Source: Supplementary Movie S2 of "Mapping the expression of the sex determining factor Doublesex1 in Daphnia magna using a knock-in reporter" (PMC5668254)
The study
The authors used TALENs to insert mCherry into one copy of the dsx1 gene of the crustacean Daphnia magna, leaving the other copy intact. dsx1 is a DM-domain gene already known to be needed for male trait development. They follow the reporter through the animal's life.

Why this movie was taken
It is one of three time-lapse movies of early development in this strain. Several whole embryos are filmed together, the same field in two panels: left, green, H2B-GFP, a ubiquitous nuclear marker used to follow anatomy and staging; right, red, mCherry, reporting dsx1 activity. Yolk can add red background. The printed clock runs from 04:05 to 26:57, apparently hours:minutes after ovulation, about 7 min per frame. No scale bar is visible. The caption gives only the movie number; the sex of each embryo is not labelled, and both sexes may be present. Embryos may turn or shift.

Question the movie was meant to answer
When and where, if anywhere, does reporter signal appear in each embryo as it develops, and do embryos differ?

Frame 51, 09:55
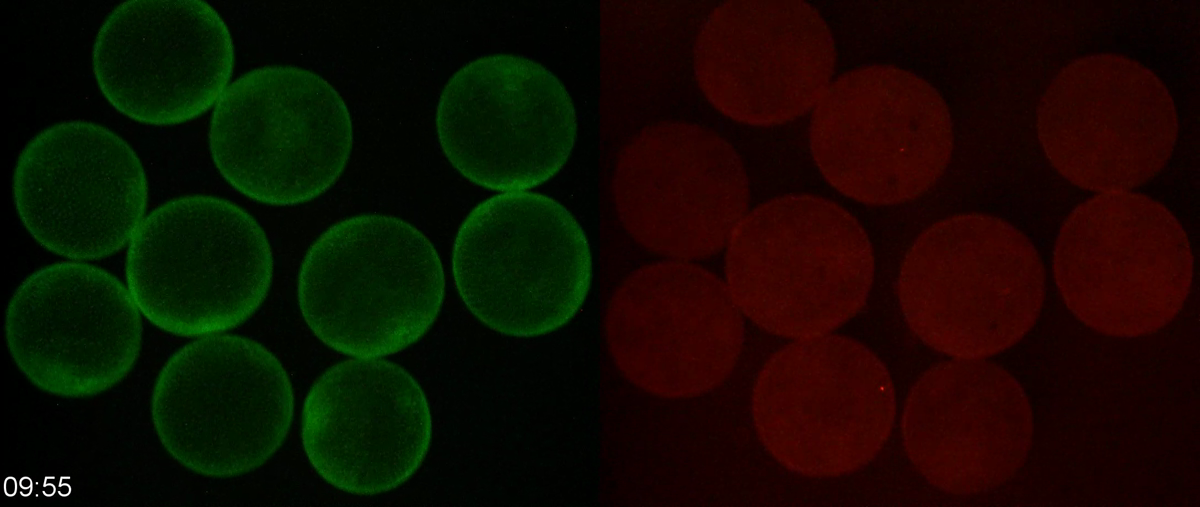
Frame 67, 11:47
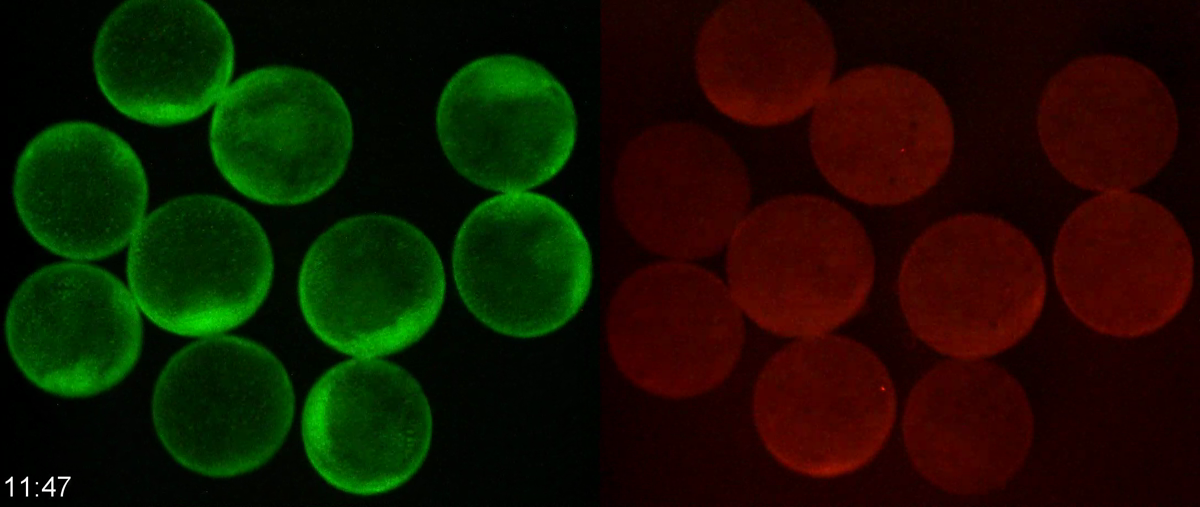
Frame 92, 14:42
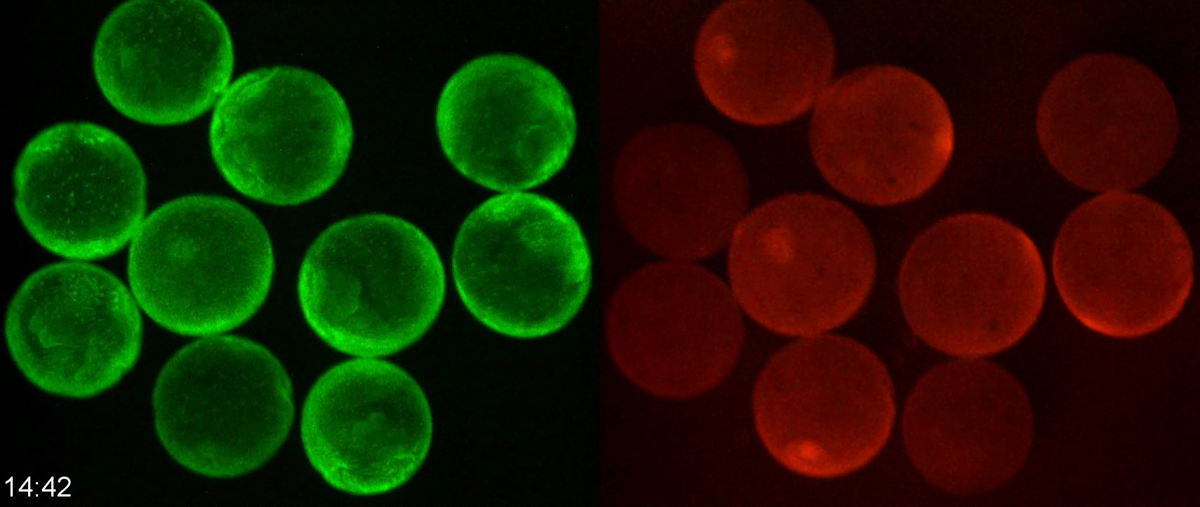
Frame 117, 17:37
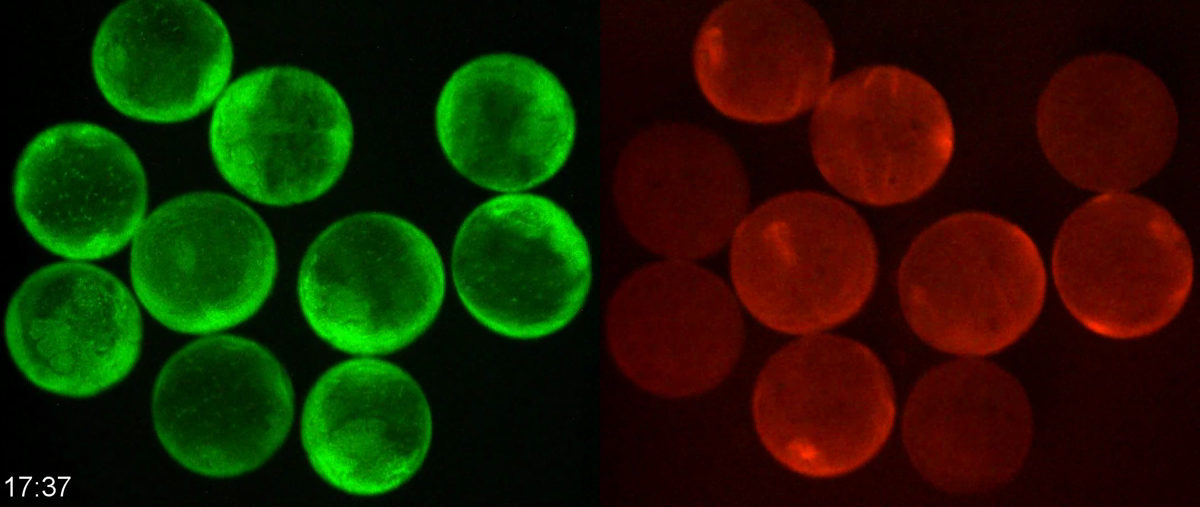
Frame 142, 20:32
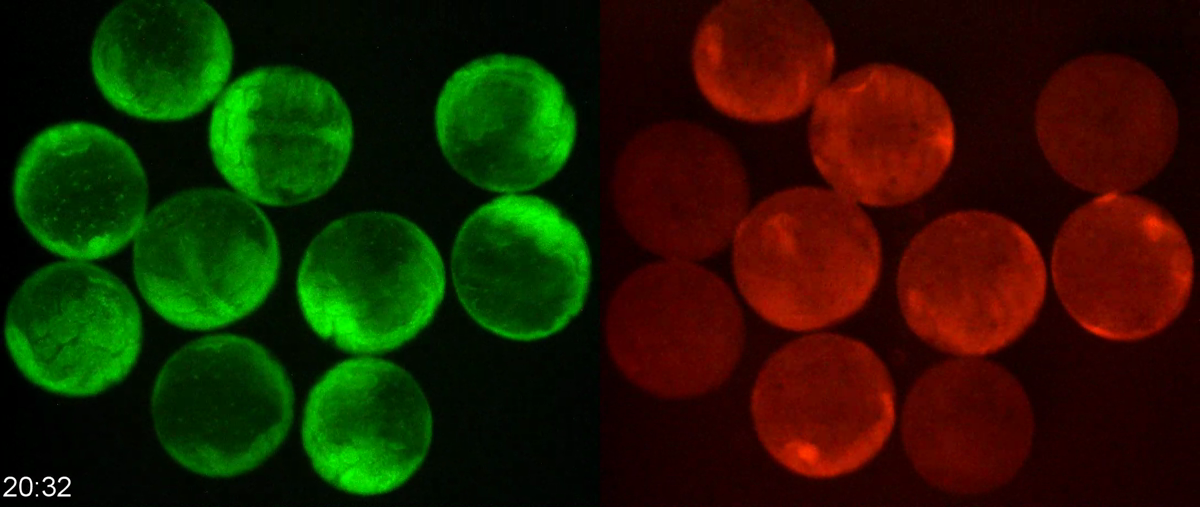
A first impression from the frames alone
A compact dsx1-positive cell group travels, stops, then stretches into a streak that outgrows its own nuclear patch. Seen: mCherry starts as a smudge inside the nuclear-dense half at about 12:15, sharpens while shifting by about 0.3 embryo diameters, and halts near 14:00. From about 16:13 it elongates into an oblique streak, while the H2B-GFP patch beneath stays compact until later. Known: published imaging of this strain describes a moving dsx1-positive group that leaves the blastopore for the posterior. Inference: the later mismatch between streak and patch is less explained. Cells may leave the mass, neighbours may switch on dsx1, or stable mCherry may be carried by departing daughters. Sex-specific expression in a migrating group so long before the body forms differ suggests a dsx1 role other than building adult male traits, or a harmless by-product of early enhancer activity.

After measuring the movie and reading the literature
Migrating male-gene cell group becomes a streak
In one male water-flea embryo measured in detail, a patch reporting the male-determining gene moves across the embryo, stops, and then becomes a narrow streak with a broad rear end lying beyond the patch of crowded nuclei it travelled with.

What is missing comes first. The cause of the streak is untested: nuclei cannot be tracked, depth is unknown, and the streak with its offset is measured in 1 of 6 males in this movie (sexes from Fig S7).

The observation itself holds, with corrections. In the mid-left male an mCherry focus appears near 12:15 beside the nuclear-dense ventral region, moves about 62 µm in 105 minutes and stops near 14:00. A GFP bump moves with it. The GFP rim turns by no more than 2 degrees and nearby texture barely moves, so this is movement within the embryo.

The focus then changes shape, starting near 14:35-15:17, earlier than the 16:13 given: 28x25 px becomes 45x12 px by 18:26. The front edge stays nearly fixed within the GFP patch while the rear edge extends. The GFP patch stays round until about 17:00, and the centres separate to about 34 µm, with panel error of 1 px or less. The red domain becomes a T: a nuclear-poor rear cap and a stem through the nuclear patch. The patch later stretches along the same line.

Several results limit this. Half-maximum widths fall if a thin bright line rises on a dim patch, so tissue narrowing is not proved. Some of the offset exists from the start, and some comes from the GFP patch moving the other way. The streak fades and its front recedes after frame 130. The top male shows a similar sequence by eye, but the lower-centre male shows no clear streak. Movie S1 offers no suitable view.

My reading, inferred, is that dsx1-positive tissue reaches the posterior zone and is rearranged along the midline, with the dense nuclei marking only part of it. Local switching-on of the reporter is a live rival.

Most of this is reported already. The source paper describes a cluster leaving the blastopore for the posterior and strengthening there (Fig 8), and a 2022 review says the cells converge in the posterior growth zone. The paper says females show a weaker, similar early pattern, so the signal is not strictly sex-specific, and the possible early role is the authors' own suggestion. Left as new is a modest detail of shape and timing, in an embryo not chosen for Fig 8 or Movie S3. It says nothing about dsx1 function.

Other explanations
1. Local change in dsx1 activity (a stem or rear edge switching on or brightening without cell movement): about 25%. For: peak contrast rises as area falls, and the rear edge advances while the GFP patch does not. Against: the GFP patch itself later stretches along the same axis. Not excluded.
2. Depth or focus (mCherry and dense nuclei in different layers, such as a fold): about 12% as main cause. For: the cap is locally dark in GFP. Against: it does not readily give a gradual change from 28x25 to 45x12 px.
3. Stable mCherry carried by daughters that have stopped transcribing: about 6%. Against: peak contrast rises to f127. For: the later fading.
4. Rotation or panel offset: under 2%.
5. Yolk background: under 1%; no comparable focus in 4 of 4 reporter-negative males.

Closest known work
Nearest, opened: PMC5668254 (source). Same strain and movie; reports migrating clusters and posterior accumulation. Left as new: the later streak and cap shape and the lag of the nuclear patch.
PMC9043111 (2022 review, passages opened): says the cells "converged in the posterior growth zone" and may induce sexual differentiation nearby; no streak in the passages read.
PMC5667737 (passages opened): same reporter at 20 hpo; posterior growth zone signal weaker after Vrille knockdown; static images.
PMC7458346 (searched within): dsx1 mutants; the one passage returned describes feminised males; no axial role seen there.
PMC4108089 (D. magna staging) and PMC6969478 (Thamnocephalus elongation): search openings only, not opened.

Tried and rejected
Rotation or drift and panel misregistration: rejected as causes. Automatic size measurement in the top and lower-centre males failed because it caught the bright rim, so those are by eye. Peak finding of the GFP patch before f91 also caught the rim; the kymograph was used instead. Females: no matching focus evident in 0 of 4 excluded or confirmed, because view and weak signal make the montage uninformative. Movie S3 could not be opened.

